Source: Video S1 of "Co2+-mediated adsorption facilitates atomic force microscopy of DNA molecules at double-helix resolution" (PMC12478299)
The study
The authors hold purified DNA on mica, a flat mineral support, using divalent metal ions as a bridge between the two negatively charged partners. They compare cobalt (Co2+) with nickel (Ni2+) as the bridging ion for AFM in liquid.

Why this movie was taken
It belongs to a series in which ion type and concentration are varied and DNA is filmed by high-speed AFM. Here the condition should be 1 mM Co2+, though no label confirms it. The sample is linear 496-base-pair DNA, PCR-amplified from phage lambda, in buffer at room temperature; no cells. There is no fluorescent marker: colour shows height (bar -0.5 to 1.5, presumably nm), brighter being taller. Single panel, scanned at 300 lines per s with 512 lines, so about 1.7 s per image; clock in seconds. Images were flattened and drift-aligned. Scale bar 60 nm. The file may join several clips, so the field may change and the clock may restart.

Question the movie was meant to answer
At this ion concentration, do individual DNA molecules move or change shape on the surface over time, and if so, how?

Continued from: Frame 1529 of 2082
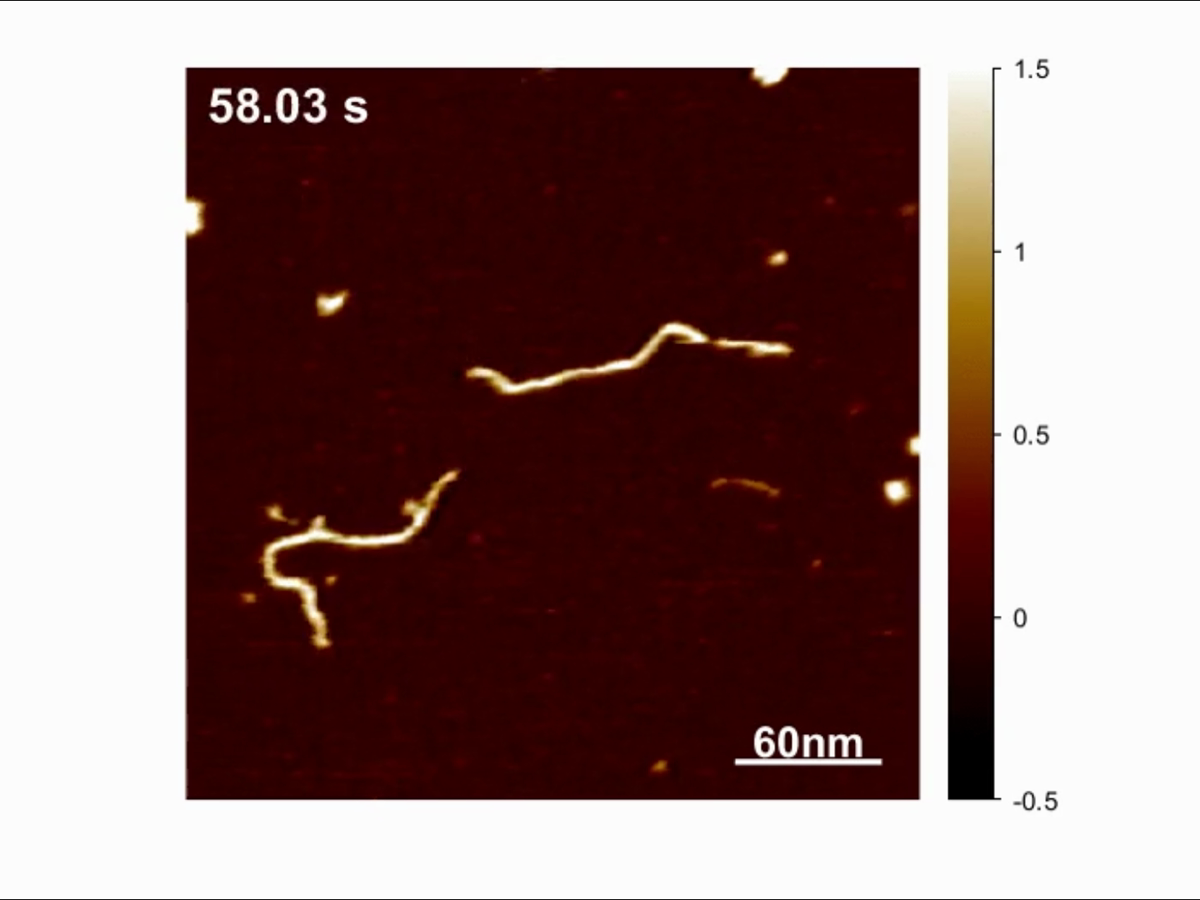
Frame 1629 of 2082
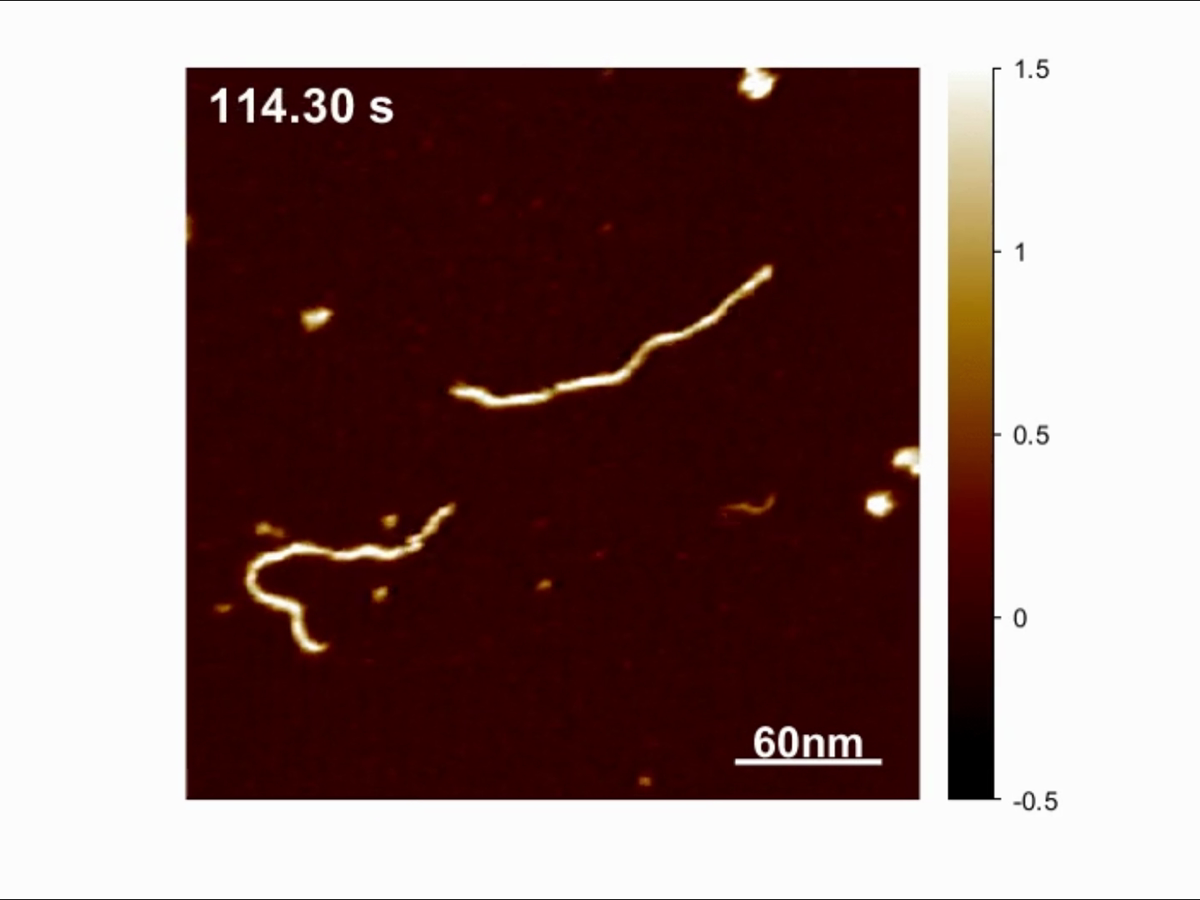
The upper duplex frees its right arm, straightens and is then caught again. At 66.56 s the arm's tip is forked, at 76.80 s it is stepped halfway up, and at 78.51 s it points obliquely upward, where it stays to 114.30 s. Bridges beyond the bend probably failed within seconds, letting stiffness open it; the ends are now about 134 nm apart on a 140 nm contour. The tip ends exactly where a small speck sat until 76.80 s, and no separate speck is visible afterwards, so the speck probably anchors it.

The lower duplex keeps its rounded turn, slightly wider now, while its right arm flattens at 66.56 s, looks doubled at 85.33 s and is raised again from about 90 s. Its nearby speck stays separate, so cation bridges alone suffice to hold this arm up. The lower tip is hooked or streaky from about 75 to 84 s, straightens by 85.33 s and has hooked again by 110.90 s, which points to bridges that catch and release the same short end. The thin thread still flexes in place.

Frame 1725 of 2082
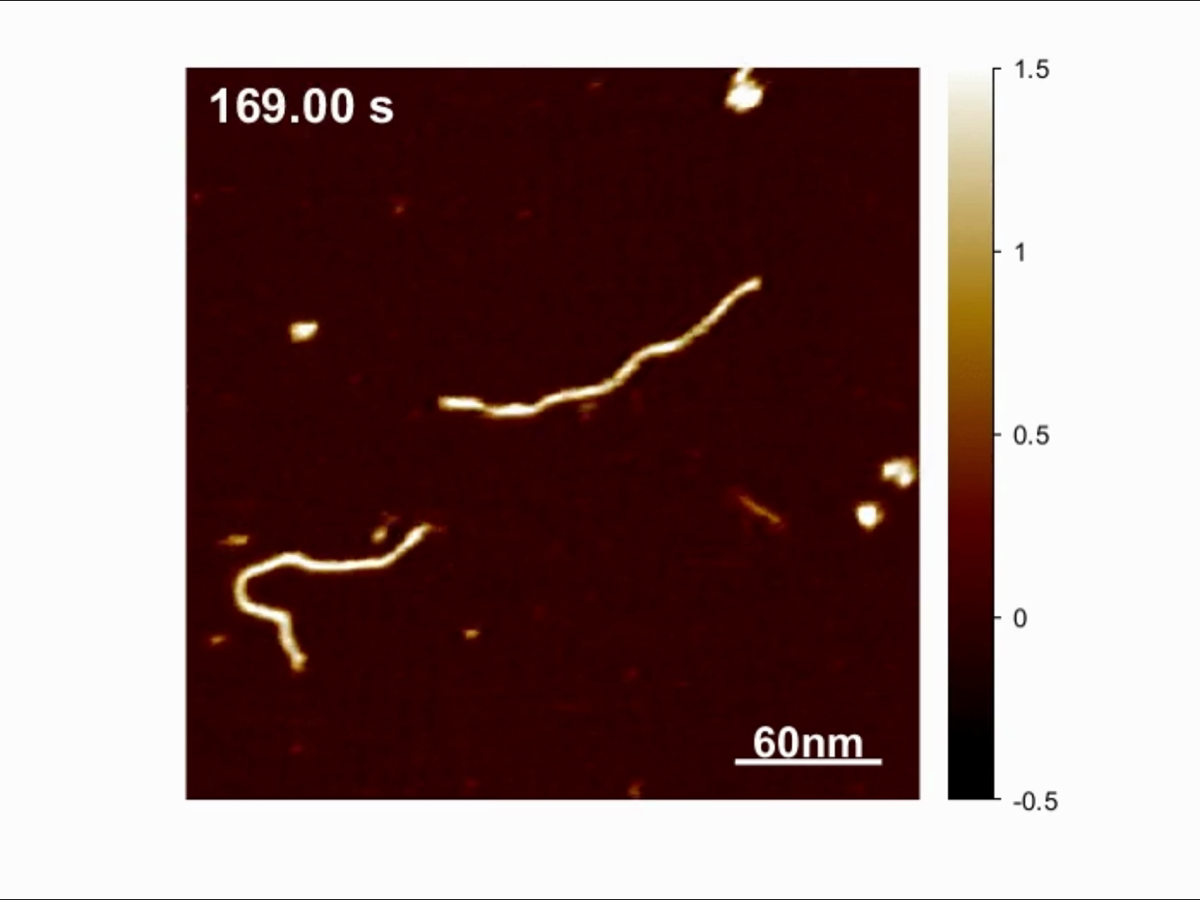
The upper duplex has largely settled. Its contour changes little from 114.30 to 169.00 s apart from a shallow kink in the right arm at about 120–128 s and brief raggedness there at 133.10 s, while the arm's end keeps its oblique position, now for about 90 s. Little bending strain remains to pull against its bridges, and the speck probably under its tip may help hold it.

The lower duplex still exchanges bridges at both ends while its costly rounded turn persists. Its lower tip unhooks by 133.10 s, is hooked again at 134.80 s and is straighter from 138.20 s, as stiffness favours. Its right tip flattens at 133.10 s, is broken at 141.70 s, rises sharply by 160.40 s and blurs again at 169.00 s, so each re-attachment there lasts only seconds.

The thin thread, about 20–25 nm long, arches, kinks or straightens in almost every view. Duplex DNA of that length should stay nearly straight, so this flexibility and low height favour single-stranded DNA over a duplex fragment, although another flexible polymer is possible.

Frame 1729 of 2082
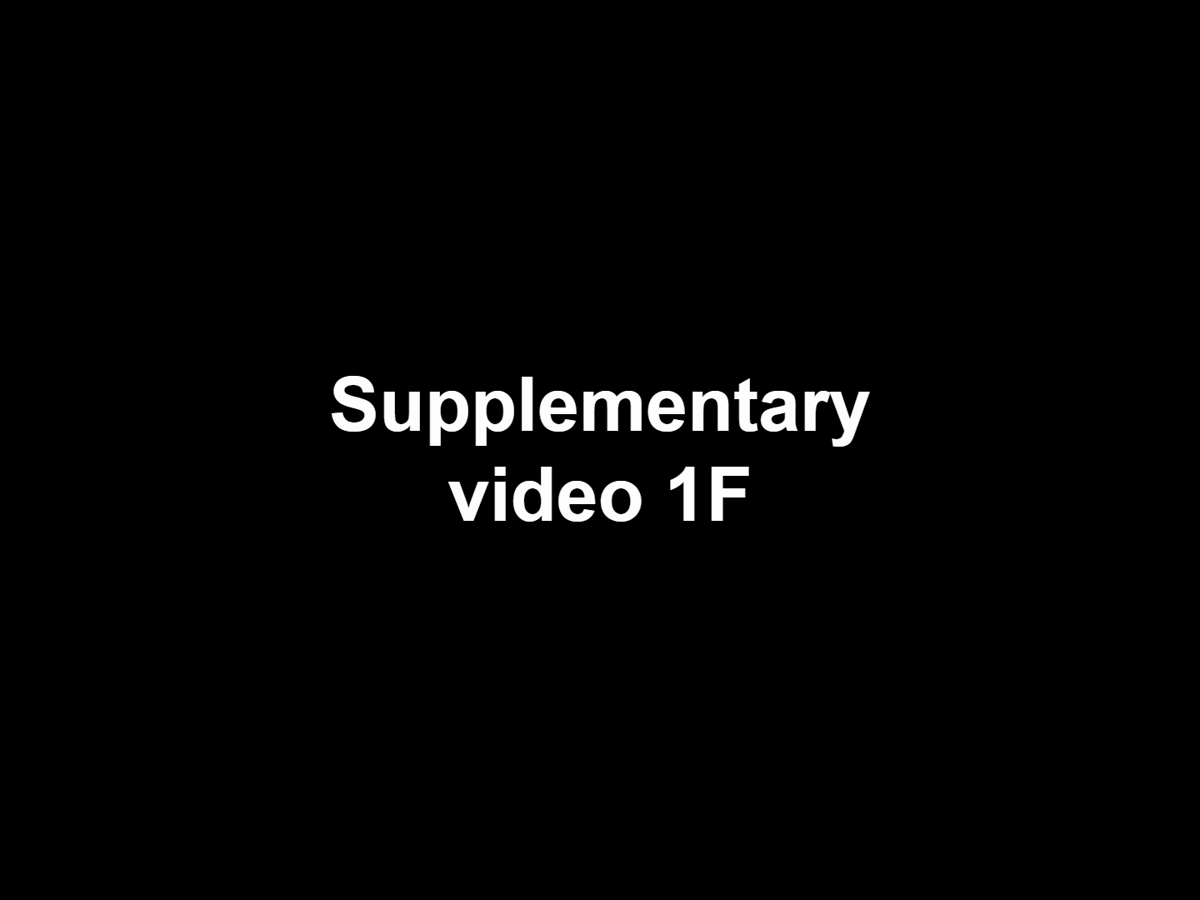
The two duplexes of clip 1E leave the record through an editing cut to a title card for video 1F, so nothing here shows desorption. At 169.00 s, the last image before the cut, both were still adsorbed: the upper one extended and sharply traced, the lower one still turned tightly with its right tip blurred.

Over nearly three minutes, 1E suggests that cation bridges hold a duplex most quietly once its bends have relaxed, since the upper molecule stopped rearranging after it straightened. Strain alone does not decide mobility, however, because the lower molecule's costly turn outlasted many re-attachments of its nearly unstrained ends. Free ends, tethered from one side only, therefore remain the most mobile parts, as in 1D. Whether the lower turn would eventually have opened is unknown. The card names no ion or concentration, so 1F may differ in condition or only in molecules.

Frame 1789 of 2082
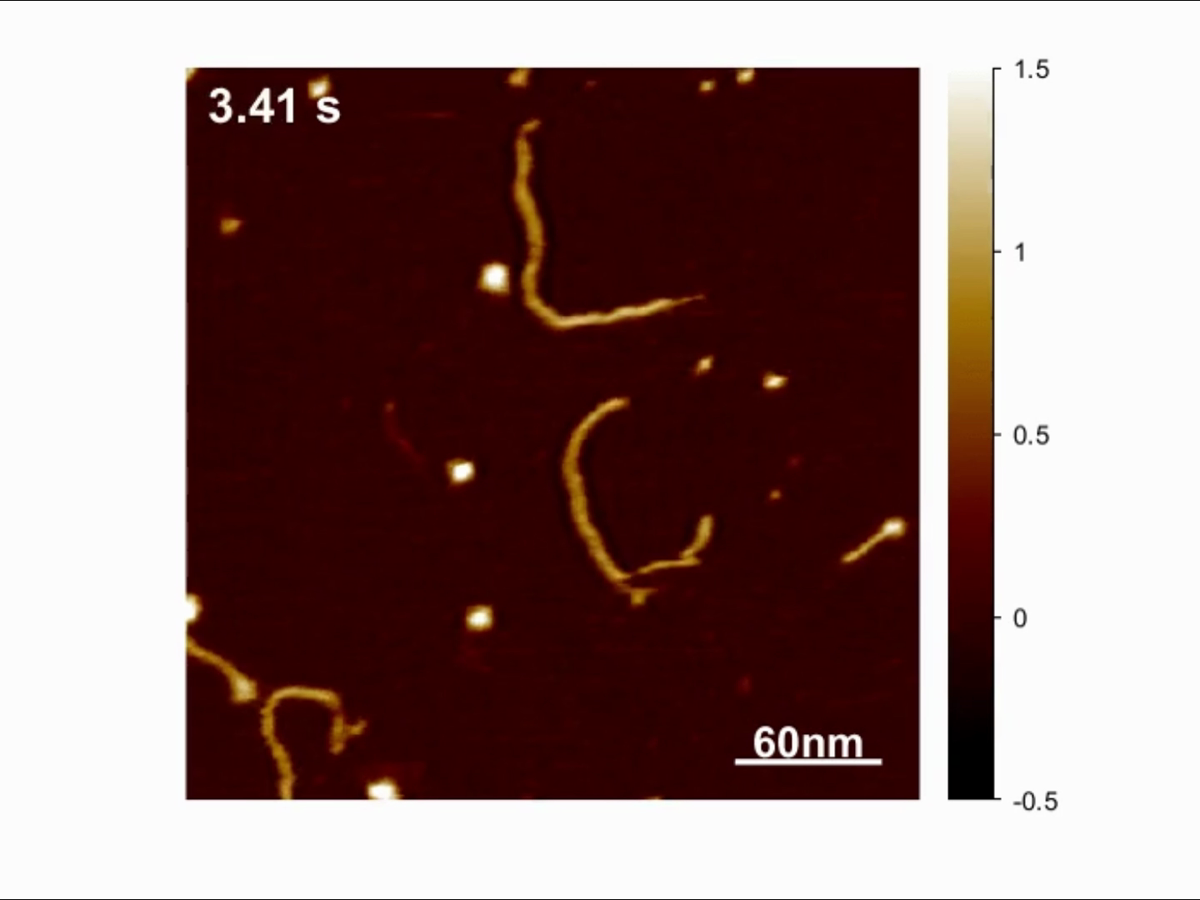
Two new complete duplexes lie on fresh mica, and at 3.41 s cation bridges hold most of each, with looseness showing at one corner and at some ends. The L-shaped duplex traces continuously for about 140 nm, including a right end that thins to a fine tail, as in 1E; that end probably moved between scan lines, though strand fraying is possible.

The C-shaped duplex, also about 140 nm long, is smooth through its upper arc but has a short spur at its lower corner, where the next stretch looks offset. The corner probably shifted during the scan, so an interior bend may be loosening, although an attached fragment could look similar. A third duplex, cut off by the border, has a forked tip, probably from rapid switching.

A thin, low thread resembles the possible single-stranded DNA in 1E. The tall particles may be ion deposits or contaminants. Later views must show whether the spur is motion.

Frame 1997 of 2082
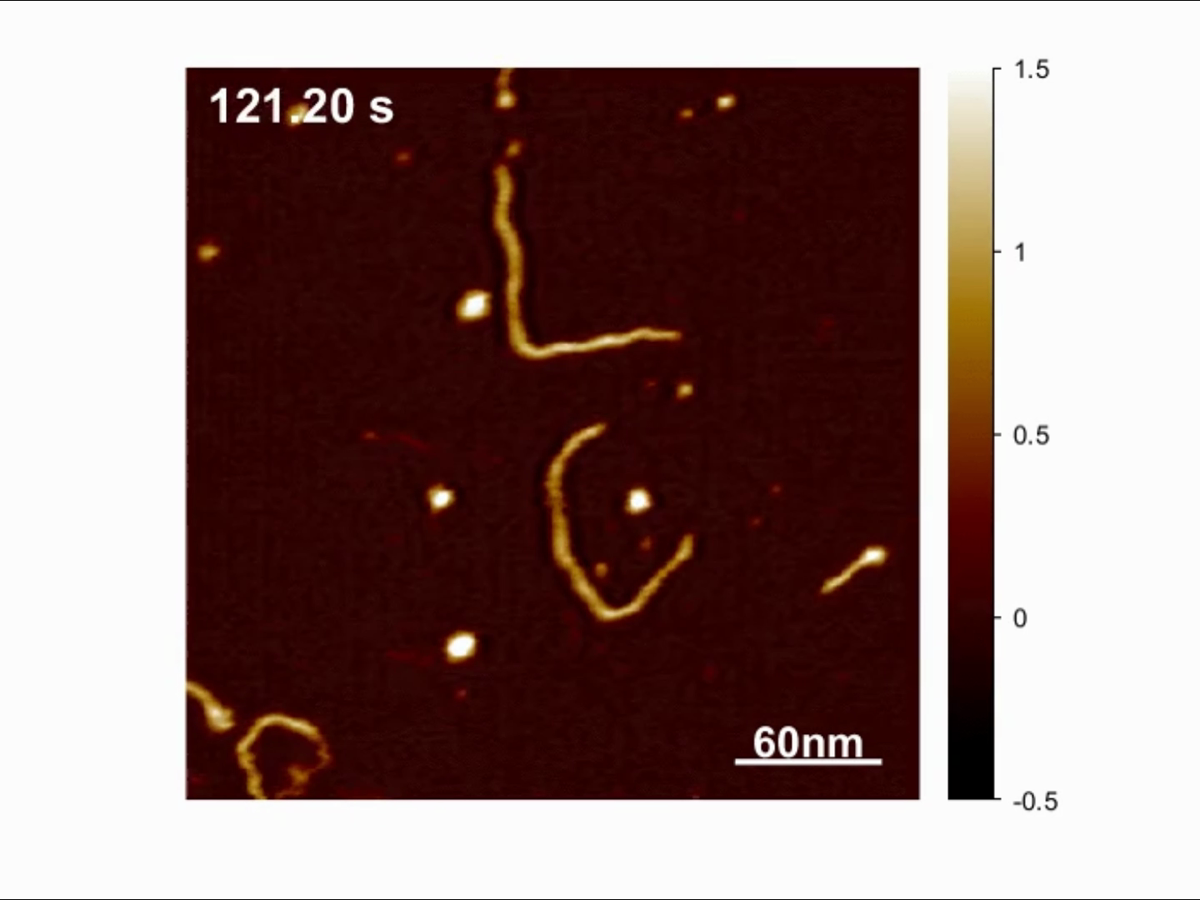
The two complete duplexes stay held overall while bends reshape, and the border molecule curls most. The C-shaped duplex's offset contour has joined up by about 5 s, which suggests motion, but the spur remains as a small separate speck just outside the corner to 13.65 s and is gone by about 17 s, so it was probably a particle beside the DNA. The lower turn is then smooth, and sharpens from about 95 s as the arm beyond it straightens, probably concentrating bending between re-formed bridges. The upper end blurs intermittently. The L-shaped duplex looks offset at its corner at 23.89 s and keeps a sharp corner from 61.44 s, but the stretch just above it, beside a tall particle, is ragged or broken at about 78–89 s, so an interior segment loosens for several scans and is re-held.

The border duplex nearly closes a ragged loop about 35 nm across by 100.70 s, a costly curl for stiff DNA; contact between its parts is unresolved.

The thin thread keeps one end fixed while the other swings, so it is probably tethered at a single strong point. A tall particle, if one object, jumps about 125–195 nm four times between 75 and 92 s, mostly along the fast-scan axis, and ends inside the C without visibly disturbing it. The tip is probably carrying it.

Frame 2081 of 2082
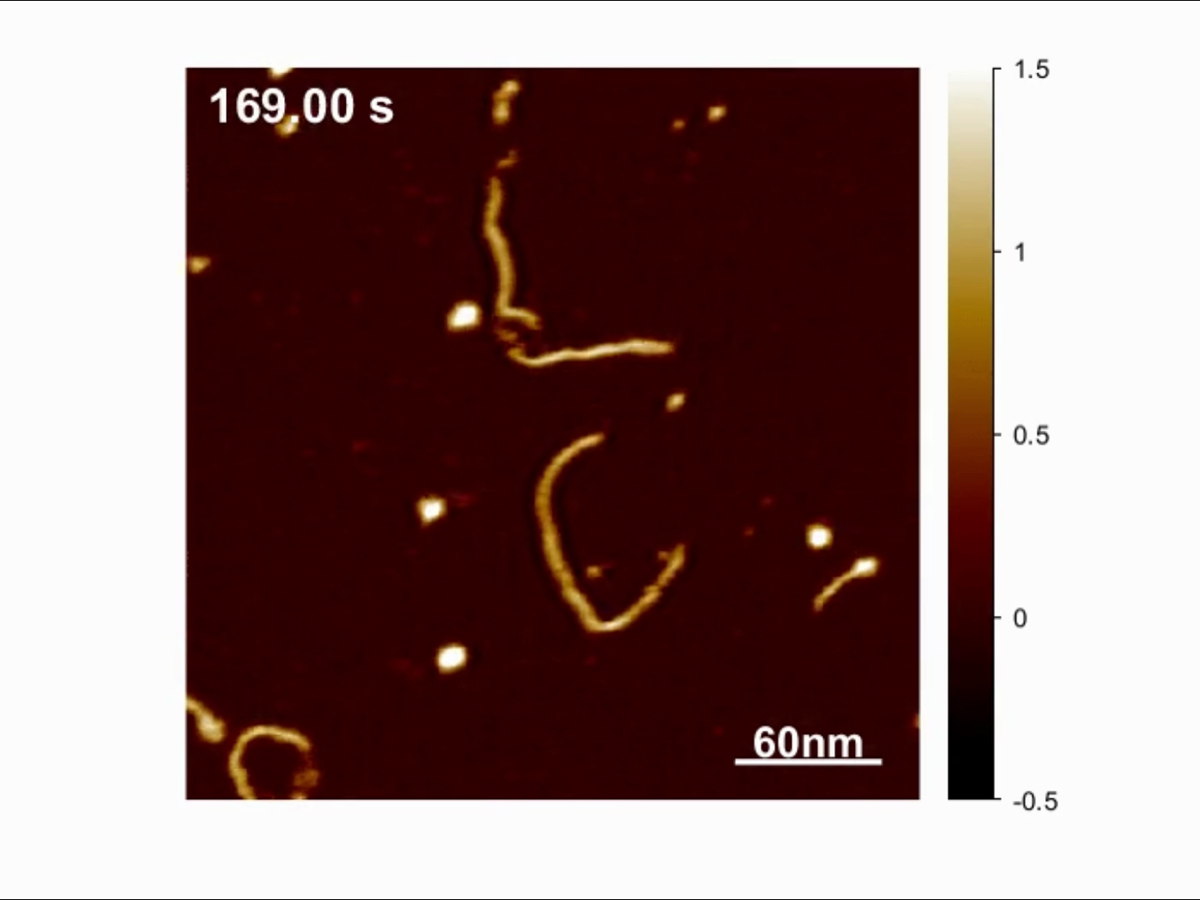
The L-shaped duplex loses its hold at its interior corner after keeping it sharp from 61.44 to 136.50 s. The corner is ragged from 141.70 s, stepped at 153.60 s, smoother and wider at 160.40 s and offset and fragmented at 169.00 s. Both arms stay in place, so it more likely jumped repeatedly during that scan than broke; bridges there probably failed while those along the arms held. This is beside the stretch that was ragged at 78–89 s.

The C-shaped duplex keeps its costly turn, but its lower tip has a spur from 146.80 s, either end motion or an attached speck. The border duplex's loop is now open on its ragged side, so near-closure was probably a transient swing.

The short filament, about 25 nm long, pivots on its taller end, curls tightly at 136.50 s and reopens, suggesting flexibility beyond duplex DNA. The loose particle leaves through the C's mouth in hops of roughly 25–40 nm, smearing along the scan as it goes.

The movie ends with all duplexes still adsorbed: under the presumed 1 mM Co2+, cation bridges retain molecules while ends, and sometimes middles, rearrange. Tip pushing remains possible.

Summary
Linear 496-bp DNA is held on mica by divalent cations, presumably 1 mM Co2+, acting as many short-lived bridges or as correlated counterions (PMC4326959). Each clip, 1A to 1F, has its own clock. In 1A (to 169.00 s), a right-angled duplex kept its corner while neighbours' ends hooked and uncurled. In 1B (3.41–167.30 s), the S-shaped duplex kept its overall contour for over two minutes, then swung one end out by 134.80 s, refolded it near 148.50 s and opened it again by 153.60 s, while the U-shaped duplex's ends were repeatedly released and caught. In 1C (1.71–146.80 s), one duplex settled and later straightened a bend; its neighbour refolded at 109–118 s and brought its arms together above a held fold by 143.40 s. In 1D (to 155.30 s), one duplex kept a tight U while another opened around a held corner by 145.10 s. In 1E (1.71–169.00 s), one duplex straightened by 78.51 s and became quiet; the other kept a rounded turn from 3.41 s as its ends moved. In 1F (3.41–169.00 s), a corner held from 61.44 to 136.50 s, though the stretch above it was ragged at 78–89 s, then loosened from 141.70 s. No complete duplex visibly desorbed.

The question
Yes: individual molecules change shape, mainly by swinging, hooking or straightening their ends over seconds, and sometimes by refolding their middles, but none clearly travels across the surface as a whole. Frames 577–709 show ends moving around mostly held middles, 981–1029 the refolding, 1301–1365 a persistent U beside an opening V, 1629–1725 settling after straightening, and 2081 a failing corner.

The answer is clear for motion but only partial for the ion's role. No label gives the condition, no Ni2+ or other concentration is identified here, and only a few molecules appear. Tip pushing is a real alternative: in 1F a particle jumps 125–195 nm, mostly along the scan lines, and in other work high-speed AFM disrupts even strong binding (PMC7496922). DNA appears lowest in 1D, about 0.5 nm against about 0.9–1.3 nm in 1A, 1B, 1E and 1F, so imaging or conditions may have differed.

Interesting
Costly turns persist in 1D and 1E while less strained ends move. Bridges may cluster there, or sequence may favour bending; the persistence is clear, the cause a guess. Filming many end-labelled molecules would show whether turns recur at one sequence position, and a scrambled sequence would test it.

Complete duplexes trace to about 135–145 nm instead of 170 nm in 1B to 1F, even when still. Calibration or unresolved bends could explain this; a partly A-like, shorter helix is only a guess. I am fairly sure of the shortfall and unsure of its meaning. Calibrated scans, several DNA lengths and helical-pitch measurements would help.

Thin filaments of about 20–25 nm in 1E and 1F flex more than duplex DNA of that length should, and one in 1F pivots about one end. They could be single-stranded DNA, with low to moderate confidence. Single-strand nuclease treatment and known single-stranded controls would test this.

